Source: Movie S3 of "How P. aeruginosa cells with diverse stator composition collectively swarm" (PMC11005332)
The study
P. aeruginosa has a single polar flagellum whose motor can be powered by two stator sets, MotAB and MotCD. The authors compare wild type with strains that have only one stator set, using single-cell imaging, swarm assays and simulations of crowded rods.

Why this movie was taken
To look at individual flagella among densely packed cells. This is the wild-type strain PA14, which has both stator sets. A small share of cells (about 5% by volume) carries FliC T394C, a flagellin change that lets the filament be stained with Alexa Fluor 488 maleimide (white on black). The other cells are present but unstained and not seen. Cells were taken from the edge of a swarm and put on a miniature 0.55% agar plate under a coverslip; filming was about 15 µm inside the edge of the expanding crowd. Single fluorescence panel, 100x objective. The protocol is 100 ms exposures at 10 frames per second, full field 133 µm wide; no clock or scale bar is seen, and whether the movie keeps this rate and field is unsure.

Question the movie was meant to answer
What does each stained flagellum do over the recording, and do the flagella differ from one another?

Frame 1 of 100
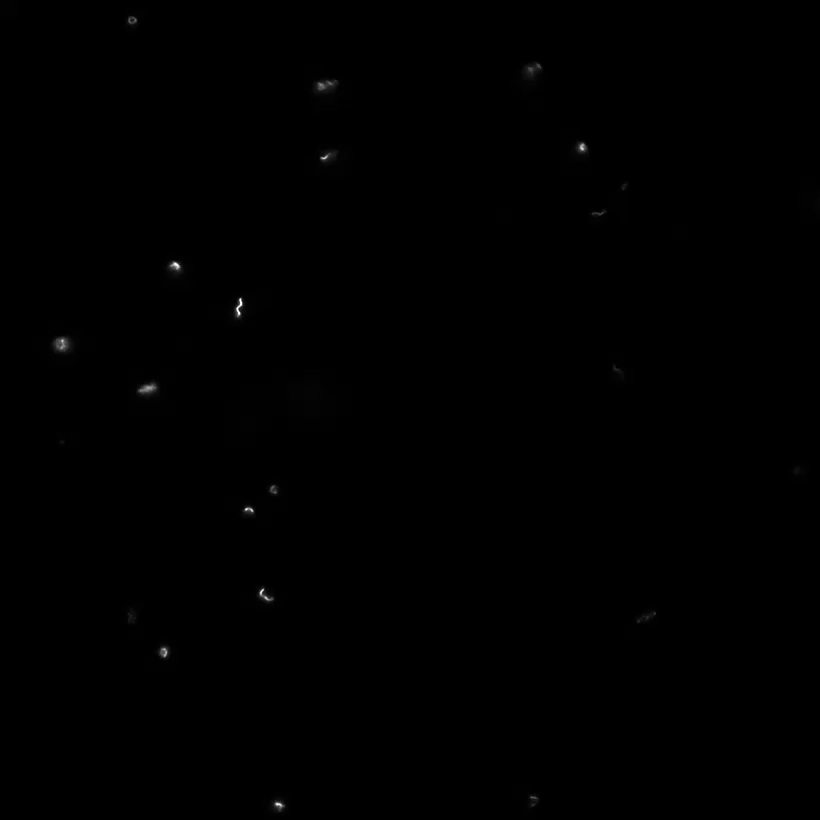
In this crowd each rod-shaped cell is pushed or pulled by one helical flagellin filament at its pole, turned by a rotary motor in the envelope. Stator complexes around the rotor, MotAB and MotCD, pass ions inward and convert that flow into torque; from other work, MotCD matters most for swarming and under high load, and the motor can reverse, switching the cell between pushing and pulling. Close-packed neighbours add drag and block paths, so the movie asks whether each motor keeps turning, stalls or changes state here. Only the labelled FliC T394C filaments are seen, about twenty of them; the dark space between is presumably filled with unstained cells.

The flagella already differ. One filament holds a crisp two-bend wave, roughly 3 µm long if the stated field applies, so it barely moved during the exposure and its motor is probably stopped or stalled. A nearby filament is smeared into a spindle, as expected if the helix turned several times within 100 ms, though defocus could contribute. Others form short arcs or small rings, which could be coiled filaments, filaments wrapped around a cell body, or helices seen end-on. One frame cannot separate these, nor show whether any state lasts.

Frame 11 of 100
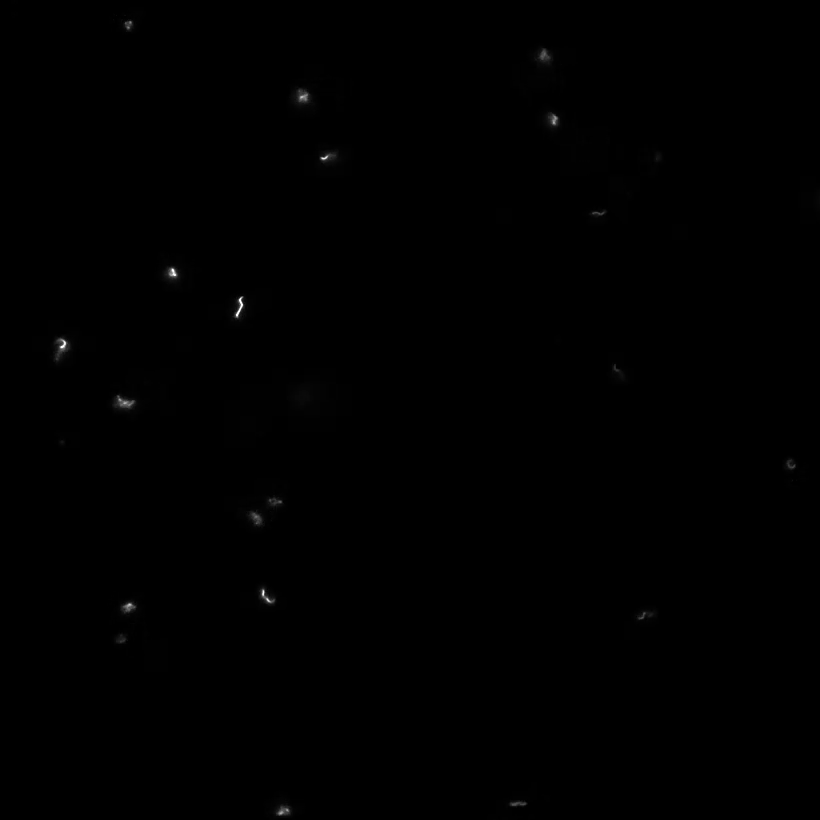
Over roughly one second, if the stated rate holds, the wild-type flagella split into parked and travelling ones. Several filaments stay in place with almost the same arc or wave, so their cells are held and their motors are probably stalled or off. Others are carried about 4 to 10 µm, changing from spindle to compact lobes and back as they go. They probably turn while their cells swim and tilt through gaps, although pushing by unseen neighbours could add to the movement.

Staying put does not always mean a stopped motor: the crisp wave I called probably stalled keeps its place, but its bends shift from frame to frame, so it is turning slowly or being rocked. At the crowd's left edge in view, a blurred ring opens into two overlapping rings, one broad and dim and one small and bright, then settles within one exposure into a sharp hook with a fainter tail and holds it. At least part of this assembly slowed or stopped. Hook and tail may be one partly curled filament or two labelled filaments lying together; refocusing alone would not readily explain the lasting hook.

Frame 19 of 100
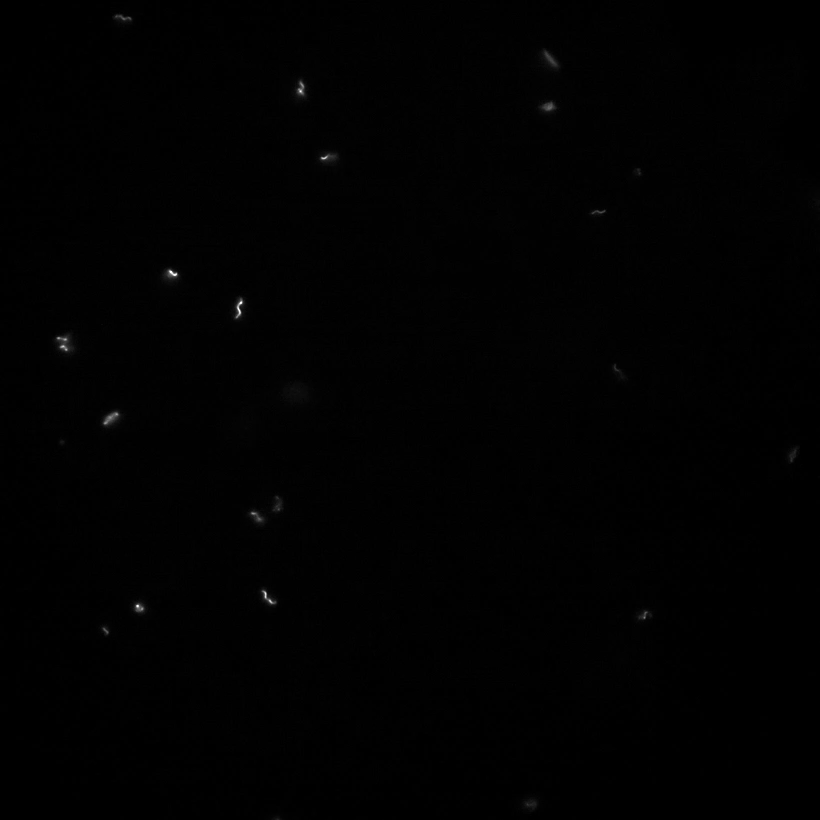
The left-edge hook holds its curve through most of this interval, but its tail does not: for one exposure the tail sharpens into a clear zigzag while the hook keeps its place, then it fades again. The two parts therefore move partly on their own, as two filaments lying together might. Near the end both blur, then show as short sharp pieces without leaving their place. Probably at least one motor resumed turning, although a nudge from unseen neighbours could have freed a trapped filament.

Just below it, a travelling filament goes about 6 µm, bunches into a compact spot for a few frames, then backs up roughly 3 µm close to its old path. This fits a motor reversal swapping pushing for pulling, but rebounding off neighbours would look similar.

Near the top of the crowd, another filament becomes a narrow spindle and stays put for about half a second. Its blur is even along the whole length, as expected if the helix turns many times per exposure, so its motor is probably spinning while the cell is blocked. Rotation does not guarantee progress. Several parked filaments still keep their shape.

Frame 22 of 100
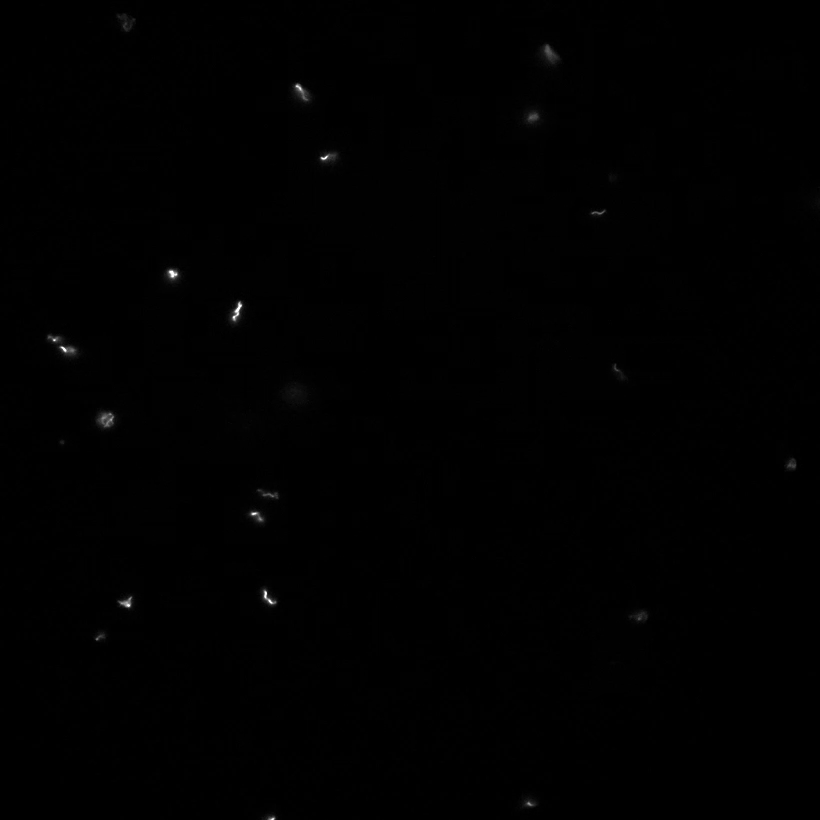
Over about 0.3 s, the active flagella reorganise between single exposures while the parked ones do not change, so the split lasts and is not one crowd-wide jam. At the left edge, the lobes now separate into a wavy filament and, beside it, a short sharp piece with a faint tail. The total labelled fluorescence there is about the same as when only the hook showed, so no second labelled cell has arrived: probably two filaments lay over each other from the start and have now swung apart, so the end of the hook does not prove that one motor restarted.

The filament that appeared to back up hardly advances, yet goes from spindle to two lobes, back to spindle, then to a round mesh about 3 µm wide. Its motor is probably still turning while the cell tilts or the filament coils; the image cannot separate these.

Lower in the crowd, a crumpled filament swings round, smears, then shows a clear wave, probably as rotation slows. The neighbour almost touching it keeps its shape, so local crowding alone does not set motor state.

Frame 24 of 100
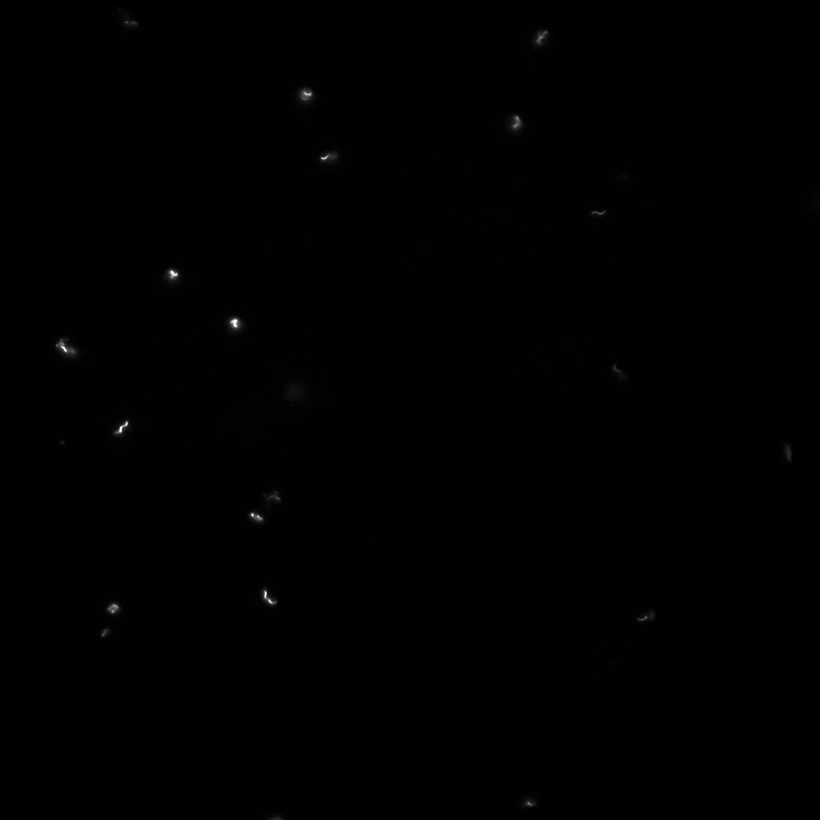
Active cells keep changing filament form within one or two exposures while parked ones hold, so the two groups persist. The round mesh below the left-edge hook was temporary: it narrows to a spindle, then becomes a crisp wave about 3 µm away. Its filament has probably re-extended or tilted back into the focal plane as rotation slowed, so any coiling was reversible.

Two filaments go the other way. A bright wave near the middle of the group collapses into a compact spot in one exposure, and one higher up folds from a wave through a U to a small ring. The cells may have tipped end-on, or the filaments may have wrapped around the cell bodies, as P. aeruginosa filaments do when swimming in liquid, between pulling and pushing (PMC13584743).

The left-edge short piece stays sharp while the wavy filament slides across it, supporting two filaments. In the lower group, the neighbour that had kept its shape now shows two spots in place, so its motor probably turns slowly or is being rocked.

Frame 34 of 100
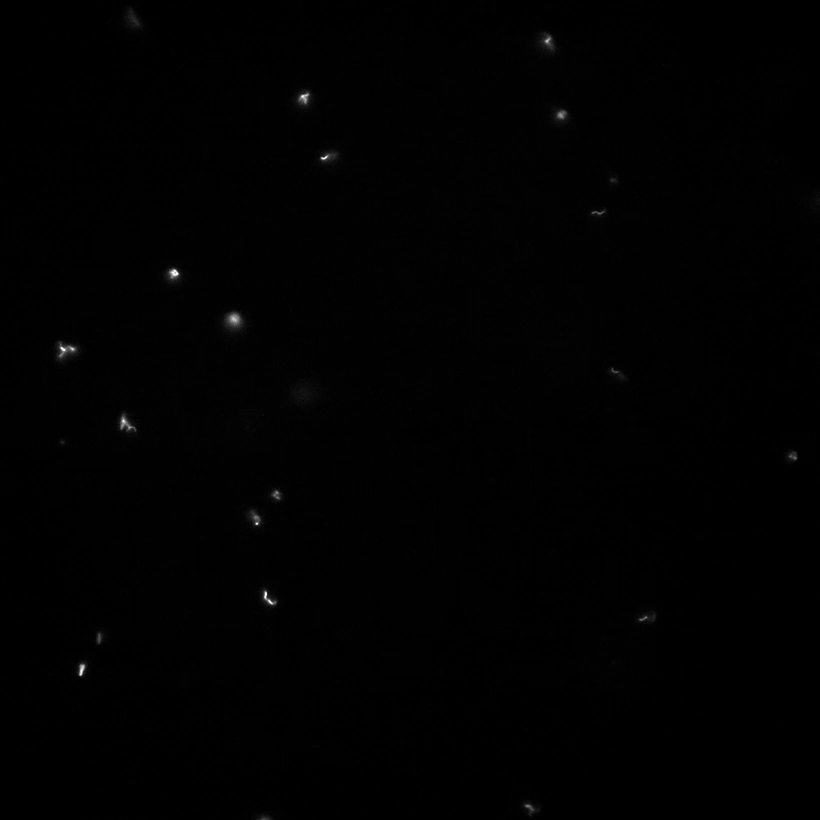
Wild-type motors again give two outcomes: some cells travel, while others rework their filaments without getting anywhere. The ring at the lower left passes its dim neighbour and ends about 11 µm away as a short streak. It makes its largest step early, then advances in smaller ones, so its cell probably swam through a gap and met resistance, though a push from unseen neighbours could contribute. Near the top, another cell makes most of its roughly 7 µm displacement in a single burst, then stays compact.

By contrast, the crisp wave below the left-edge hook becomes a mesh, a compact knot, a spindle and a forked shape within about 4 µm. Its motor is probably turning while the cell is trapped or tumbling. A bright compact filament near the group's middle holds still, then blurs into a round glow, more likely by leaving focus than by restarting. Several parked filaments do not change.

The wavy filament stays beside the left-edge short piece and swings around it, so the two are held together: two cells caught side by side, or two filaments on one cell.

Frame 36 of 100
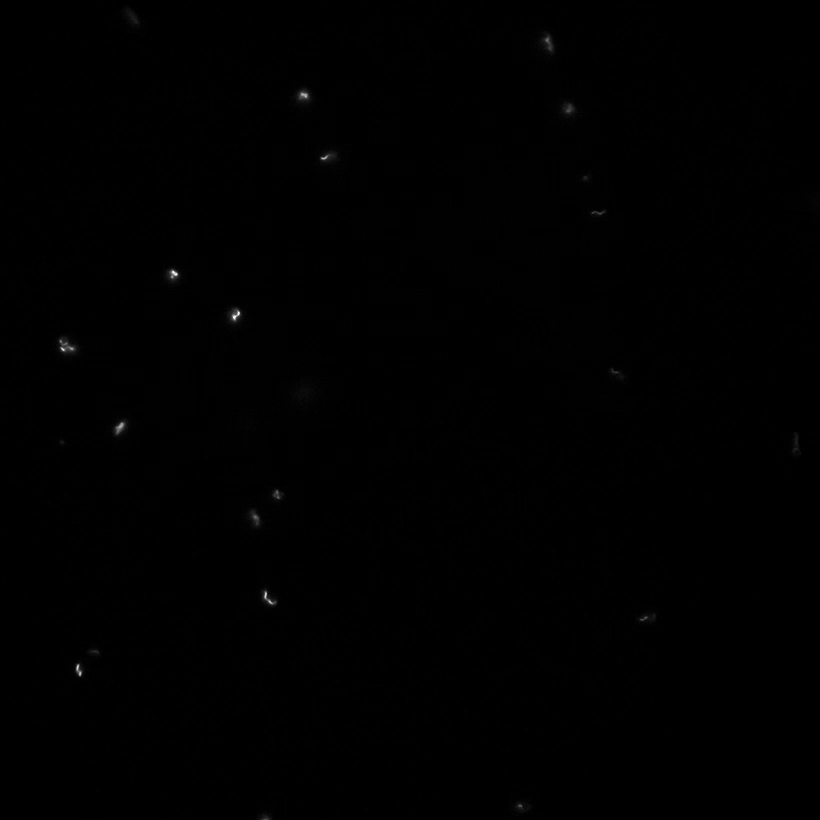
Within about 0.2 s, several wild-type flagella change form while parked neighbours do not, so the motors still seem to act cell by cell. The round glow near the group's middle sharpens into a compact two-lobed filament, supporting my reading that it had left focus: its cell probably tilted or was lifted, then came back.

At the right edge of the view, a compact filament holds for one exposure, then appears as a drawn-out form about 4 µm long, with a small loop at one end. It probably uncoiled or swung flat as the motor changed speed or direction; the image cannot say which. The forked filament below the left-edge pair crumples, then narrows to a spindle within about 1.5 µm, probably still turning with little progress.

Near the still, crisp wave at the upper right, a faint filament travels roughly 5 µm, curving as it goes. Its cell is probably swimming, so a path exists beside a parked cell, although it may lie at another depth.

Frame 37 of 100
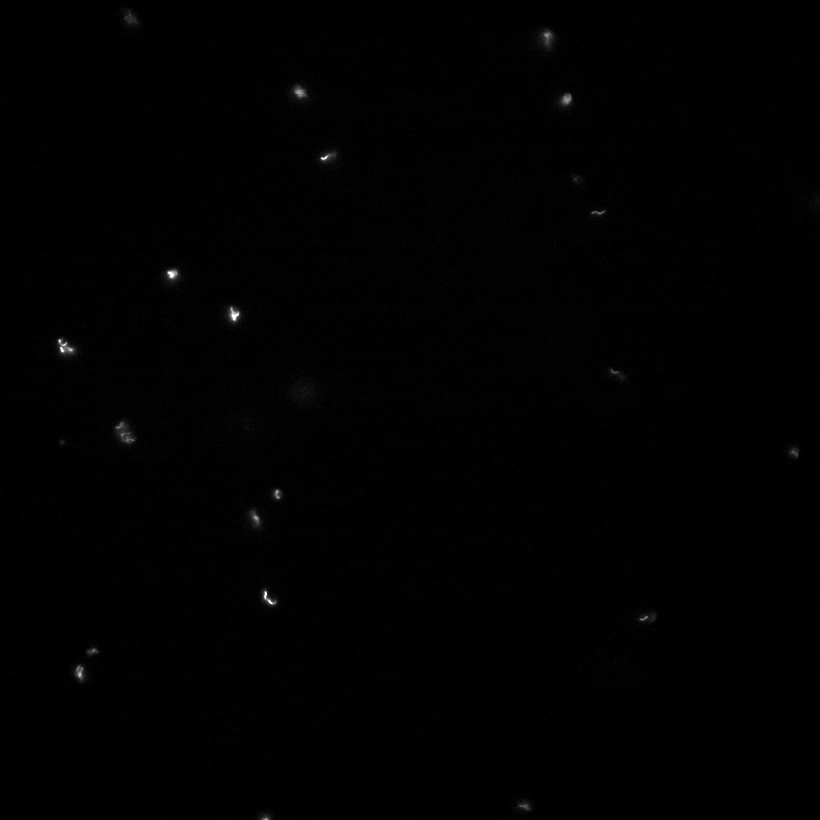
Within one exposure, the strongest change is again in a single motor's filament. The spindle below the left-edge pair opens into a fainter mesh about 4 µm long, with several short, sharp segments in it. A steadily fast-spinning helix should blur smoothly, so this filament probably turned unevenly, pausing at several angles, or swung sideways. Labelled P. aeruginosa filaments in soft agar swing between gaps in this way while the cell body stays trapped (PMC13188907). It formed a mesh earlier too, so this cell seems to cycle between forms while making little headway.

At the right edge of the view, the drawn-out filament is compact again, so its extension was brief; a swing or tilt now looks as likely as uncoiling. The two-lobed filament near the group's middle becomes a short Y in place, probably turning slowly or being rocked.

The faint filament near the parked upper-right wave moves only about 1.5 µm further. That wave and several other parked filaments hold their shape, as does the left-edge pair, consistent with two filaments held together.

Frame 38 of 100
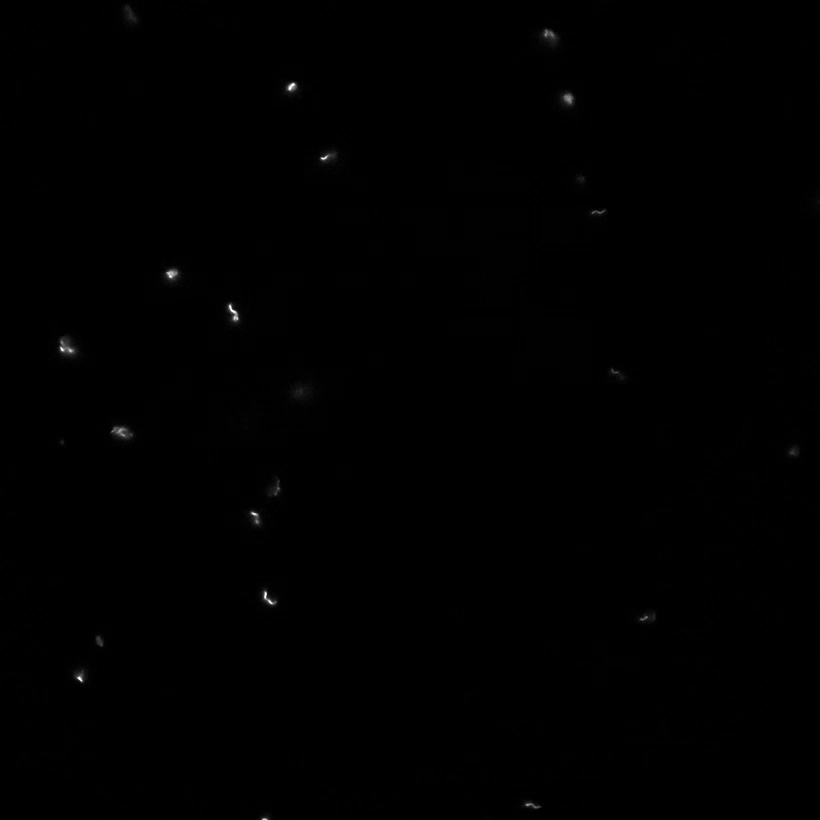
The left-edge pair now separates by behaviour: the upper filament blurs from a sharp arc into a soft glow while the two bright lobes of the hook beside it barely change. The upper motor probably sped up, or its filament tilted out of focus, so two touching cells need not share a motor state.

Elsewhere, several filaments seem to slow enough to show their shape. The short Y near the group's middle opens into a crisp wave about 3 µm long with a bright knot at one end, so the Y was probably one filament caught in more than one position. At the lower edge of the view, a smear also becomes a clear wave. Lower in the group, a small ring does the opposite, spreading into a dim, broken mesh, probably as it uncoils or swings.

The mesh below the left-edge pair narrows but keeps several streaks, supporting uneven rotation. The parked filaments remain fixed.

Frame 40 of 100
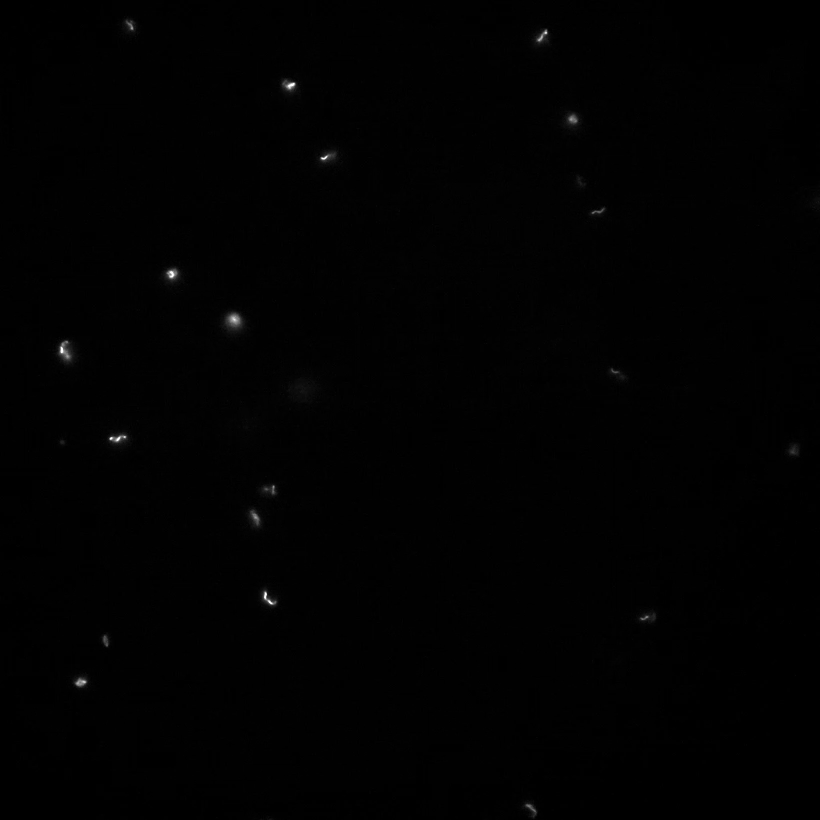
Over about 0.2 s, several motors apparently slow while others speed up or tilt away, so changes still run cell by cell. The mesh below the left-edge pair draws into a compact spindle and then a crisp wave about 3 µm long. Its motor has probably slowed again, showing that this cell's filament keeps an extended helical form between its tangled phases. Near the top, a two-lobed filament also sharpens into a wave.

The filament near the group's middle does the opposite, shortening to a wedge and then a round glow. It did the reverse earlier, so its cell is probably rocking end-on or out of focus without leaving its place. Lower in the crowd, a two-spot filament smears into a spindle in place and stays smeared, consistent with its motor turning faster while the cell is held.

In the left-edge pair, the upper arc sharpens again, so its blur was brief, and one lobe of the hook fades. Several parked filaments remain unchanged.

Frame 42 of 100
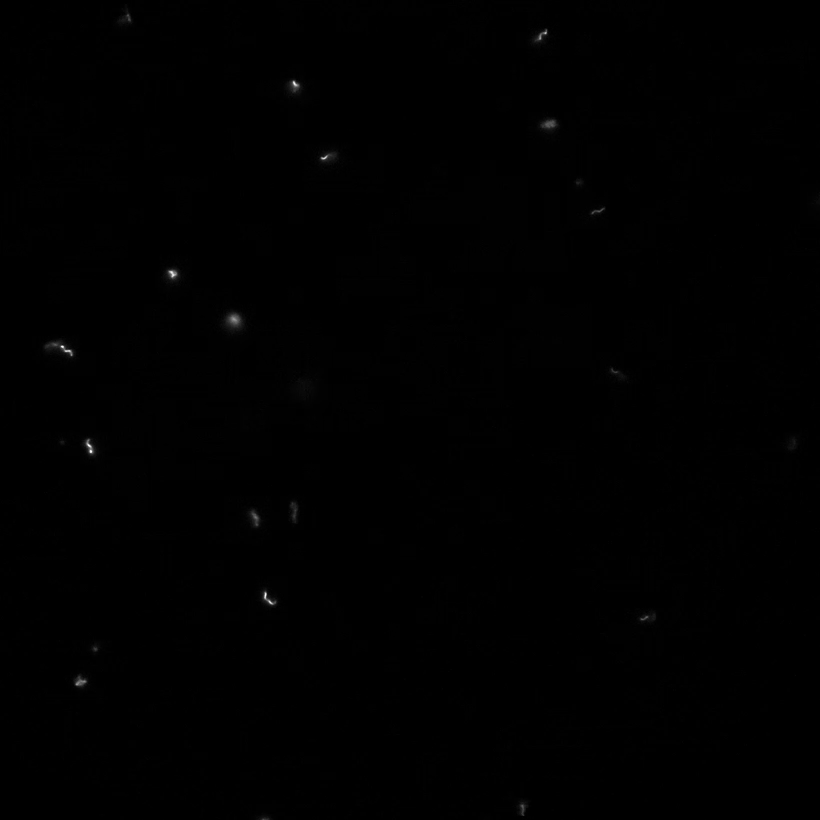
Two wild-type cells that had been reworking their filaments now make real headway, so crowding held them only temporarily. The crisp wave below the left-edge pair smears lengthwise, then reappears as an equally crisp wave about 5 µm away, turned through a steep angle. Its motor probably drove a short run and slowed again, though a shove from neighbours would look similar. Lower in the crowd, the dim, broken mesh opens into a wave, then a spindle, moving over 5 µm and swinging almost perpendicular. The smeared filament beside it stays put.

The left-edge pair loses its long-held hook: it straightens, then swings into a line nearly 5 µm long, with a sharp zigzag joined to a faint arc. The two filaments turn together, which supports mechanical coupling, but I cannot assign each segment to a cell.

At the upper right, a round glow becomes a spindle and moves about 4 µm, mostly in the last exposure. Several parked filaments still hold their shape.

